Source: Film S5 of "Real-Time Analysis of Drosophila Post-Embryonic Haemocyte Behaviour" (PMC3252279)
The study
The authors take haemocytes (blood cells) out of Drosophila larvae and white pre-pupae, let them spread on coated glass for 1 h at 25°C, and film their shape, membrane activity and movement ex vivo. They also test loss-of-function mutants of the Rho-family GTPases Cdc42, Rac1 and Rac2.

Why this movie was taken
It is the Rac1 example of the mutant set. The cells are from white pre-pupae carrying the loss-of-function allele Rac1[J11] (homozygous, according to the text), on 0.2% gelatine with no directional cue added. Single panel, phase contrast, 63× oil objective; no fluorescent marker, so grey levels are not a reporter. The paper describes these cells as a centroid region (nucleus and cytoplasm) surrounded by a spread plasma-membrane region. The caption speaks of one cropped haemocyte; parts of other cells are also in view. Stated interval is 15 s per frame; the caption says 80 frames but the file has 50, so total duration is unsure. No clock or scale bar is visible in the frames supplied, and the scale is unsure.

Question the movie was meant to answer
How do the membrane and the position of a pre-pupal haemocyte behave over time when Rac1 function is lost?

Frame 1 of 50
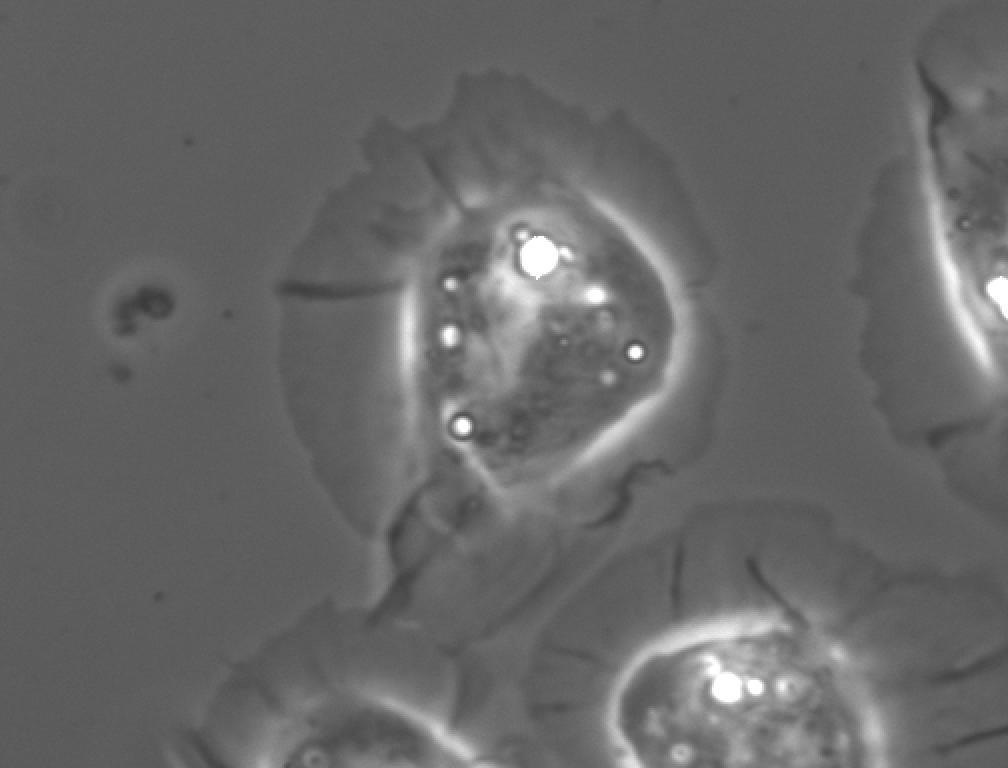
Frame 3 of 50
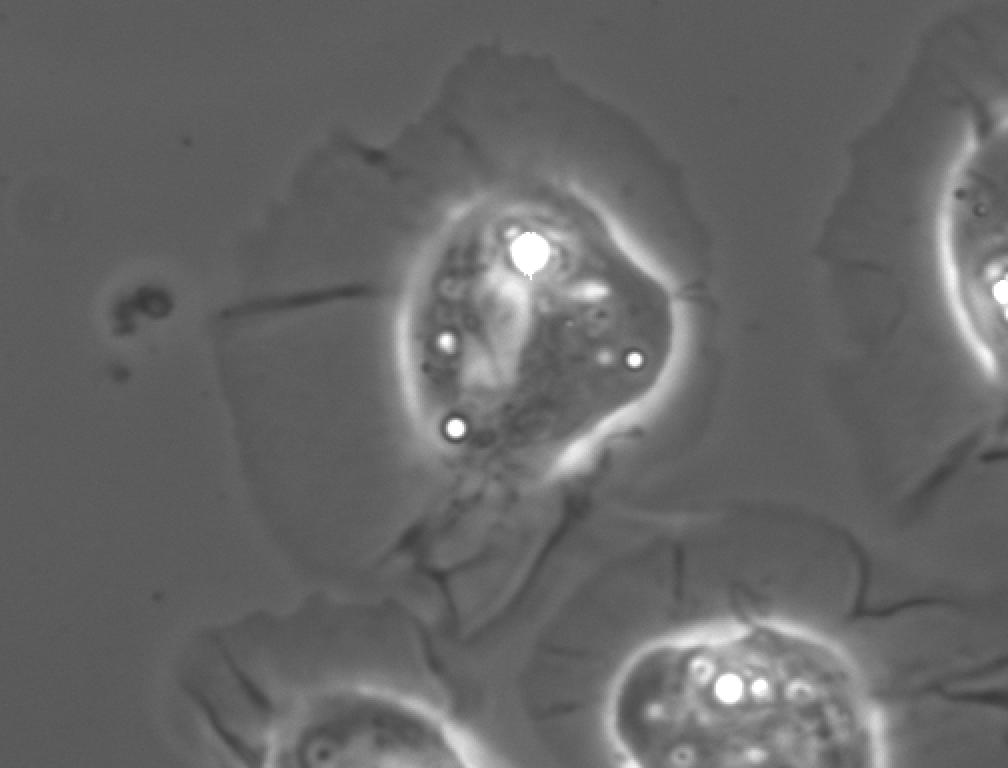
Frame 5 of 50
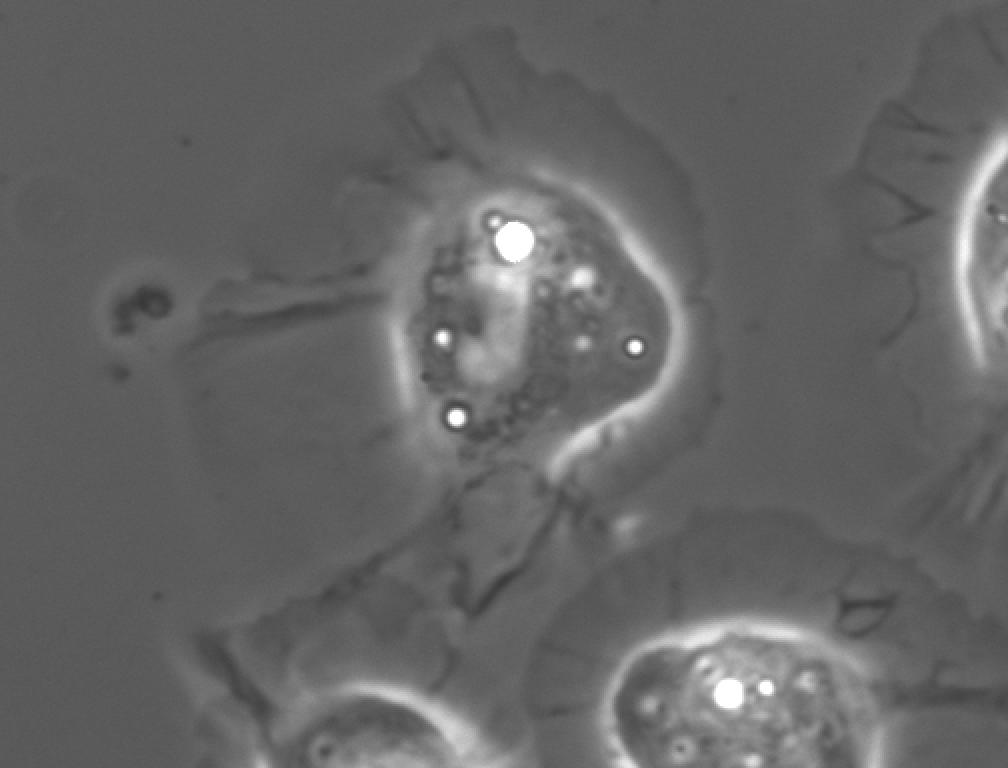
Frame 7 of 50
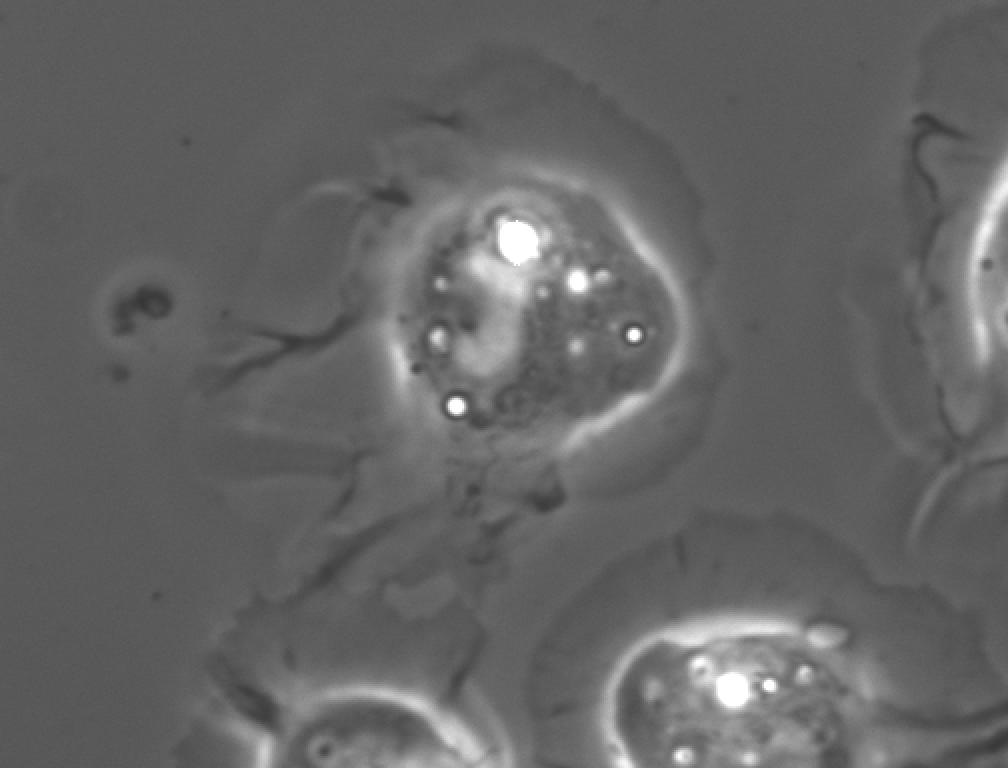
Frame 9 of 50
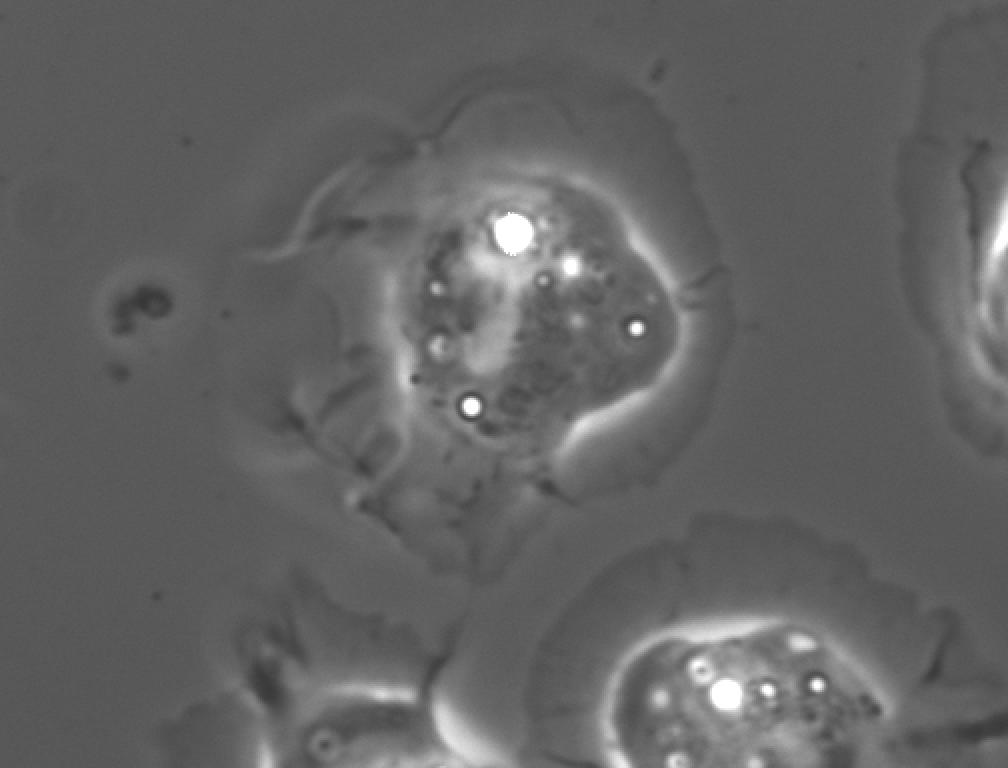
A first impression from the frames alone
A radial seam, often a V-shaped pair of folds, returns at nearly the same place on the cell edge. Seen: a fine line leaves this tip in frames 1-3, becomes a V in frames 10-11, is the notch where lamella withdraws in frames 12-13, and carries short ribs in frames 23-24. It is a V again in frames 36-38, a faint single line in frames 40-43, and a clear V in frames 47-50. These positions almost coincide although lamella around them is lost and rebuilt. The cell body is cornered here in frames 10-16 and 47-50, but rounder in between. Inference: a lasting adhesion, a patch on the glass or a cortical landmark may set where lamellar sectors meet. This would be a spatial memory that the notes, which stress shifting sectors, do not explain. A simple geometric effect of the corner is an alternative.

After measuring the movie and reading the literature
Membrane folds restart at one spot on glass
In one filmed fly blood cell lacking Rac1, membrane folds started five times at nearly the same spot on the glass (four times within a few pixels, the fifth less exactly) while the membrane around it was rebuilt, although tests over the whole cell edge could not rule out chance.

The chance question comes first. Two automated tests over the whole rim found no more clustering of fold onsets than random placement (p=0.24; p=0.60). The second missed two weak onsets, and the site was picked by eye, so recurrence beyond chance is not established.

The observation itself is real. The cell in Film S5 sits almost still while its thin membrane skirt is lost and rebuilt. At the right tip, folds start at about frames 2-4, 8-9, 21-22, 33-34 and 45-46: five onsets in one cell.

It is not a persistent seam. The angle-time map shows folds starting at one place and moving apart along the rim, most clearly after frame 9; a new pair starts at the origin while an old arm is still visible 25-30 degrees away. The starting site is what returns. The last four starts are about 12 frames apart, but three intervals do not make a clock and autocorrelation gave no support.

After drift correction the upper fold starts within 6 pixels in height on all five occasions; relative to the body centroid, a large granule or the rightmost halo point the scatter is 5-9 times larger. Against this, the fifth fold base is displaced by about 17 pixels left and 9 down, and the nearby body edge itself hardly moved until late, so a spot on the glass and a landmark in a stuck edge cannot be separated. A corner is not required: at three of five starts the edge was flatter than a circle, and one round Rac2 cell shows a similar V in two episodes, itself not above chance.

The likeliest reading is a bit of edge that stays stuck to the gelatine, where the sheet folds as its neighbours withdraw. That is inferred; no adhesion marker exists and no mark was seen there. A glass speck meets the lamella tip in frame 10 but lies off the fold origin.

No Rac effect is claimed: one Rac1 cell, one Rac2 cell and one wild-type cell were measured. The source paper reports reduced motility and plots tracks, not fold positions. Adhesions that survive lamella cycles are known in fibroblasts (PMC4167701), and Rac1[J11] disturbs integrin placement in haemocytes (PMC3095607). What remains is a small, untested case that longer movies with an integrin or talin marker could settle.

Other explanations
1. Chance or selection of a striking site (about 25%). For: p=0.24 and 0.60; fold-rich sites also at 60-120 deg. Against: the rim from about +30 to +55 deg is nearly fold-free (2-10% of frames per bin) and onsets agree within 6 px at x=705.
2. A speck or patch on the glass (about 15%). For: a fixed speck near (753,325); in frame 10 the lamella is pointed on it. Against: it lies beyond and below the onset point, and most V shapes do not reach it.
3. Body-corner geometry (about 5%). For: the first two onsets were at ordinary curvature with a cornered outline. Against: low curvature at onsets 3-5; a similar V on a round Rac2 cell.
4. A landmark carried inside the cell (about 5%). Against: scatter 5-9 times larger relative to centroid, granule or halo than to glass. A cortical landmark in an edge that itself stays put is not excluded, since that edge barely moved until late.
5. Imaging artefact (under 1%): drift at most 2.4 px, no repeated frames.

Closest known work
PMC4167701 (nearest; passages opened): filopodia shaft adhesions in fibroblasts mature through repeated local lamellipodium advance and retraction. Same: a substrate attachment at the edge survives lamella cycles. Differs: mammalian cells, integrin imaged, no fold pairs. What is left as new: repeated fold onset at one place in one Rac1 haemocyte. 
PMC3095607 (passages opened): Rac1[J11] disturbs beta-integrin localisation in haemocytes, shown mainly in lamellocytes. Same allele; no live edge dynamics or folds. 
PMC3252279 (source, opened in part): same movie, site not mentioned. 
PMC3817791 (not opened; listing only): Rac-deficient fibroblasts spread and form focal adhesions without lamellipodia. 
Lateral membrane waves and periodic lamellipodial contractions are recalled only; searches did not return them.

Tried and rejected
Whole-rim onset clustering: not significant in the main movie (p=0.24), S1 (p=1.0) or S6 (p=1.0). Glass-coordinate episodes: not significant in any of the three (p=0.60, 0.89, 0.42), low power. Autocorrelation: no convincing period in the main movie, so no clock is claimed. First curvature measure was spoiled by the lower outline and replaced. Fold position SD over all frames mixes sites and drift within episodes; it is no fair comparison for onset scatter, and another site in the main cell is as loose (SD 22 and 15 px) as wild type (about 21 and 20). No static mark under the site. Literature search for adhesion-templated folds found nothing closer.

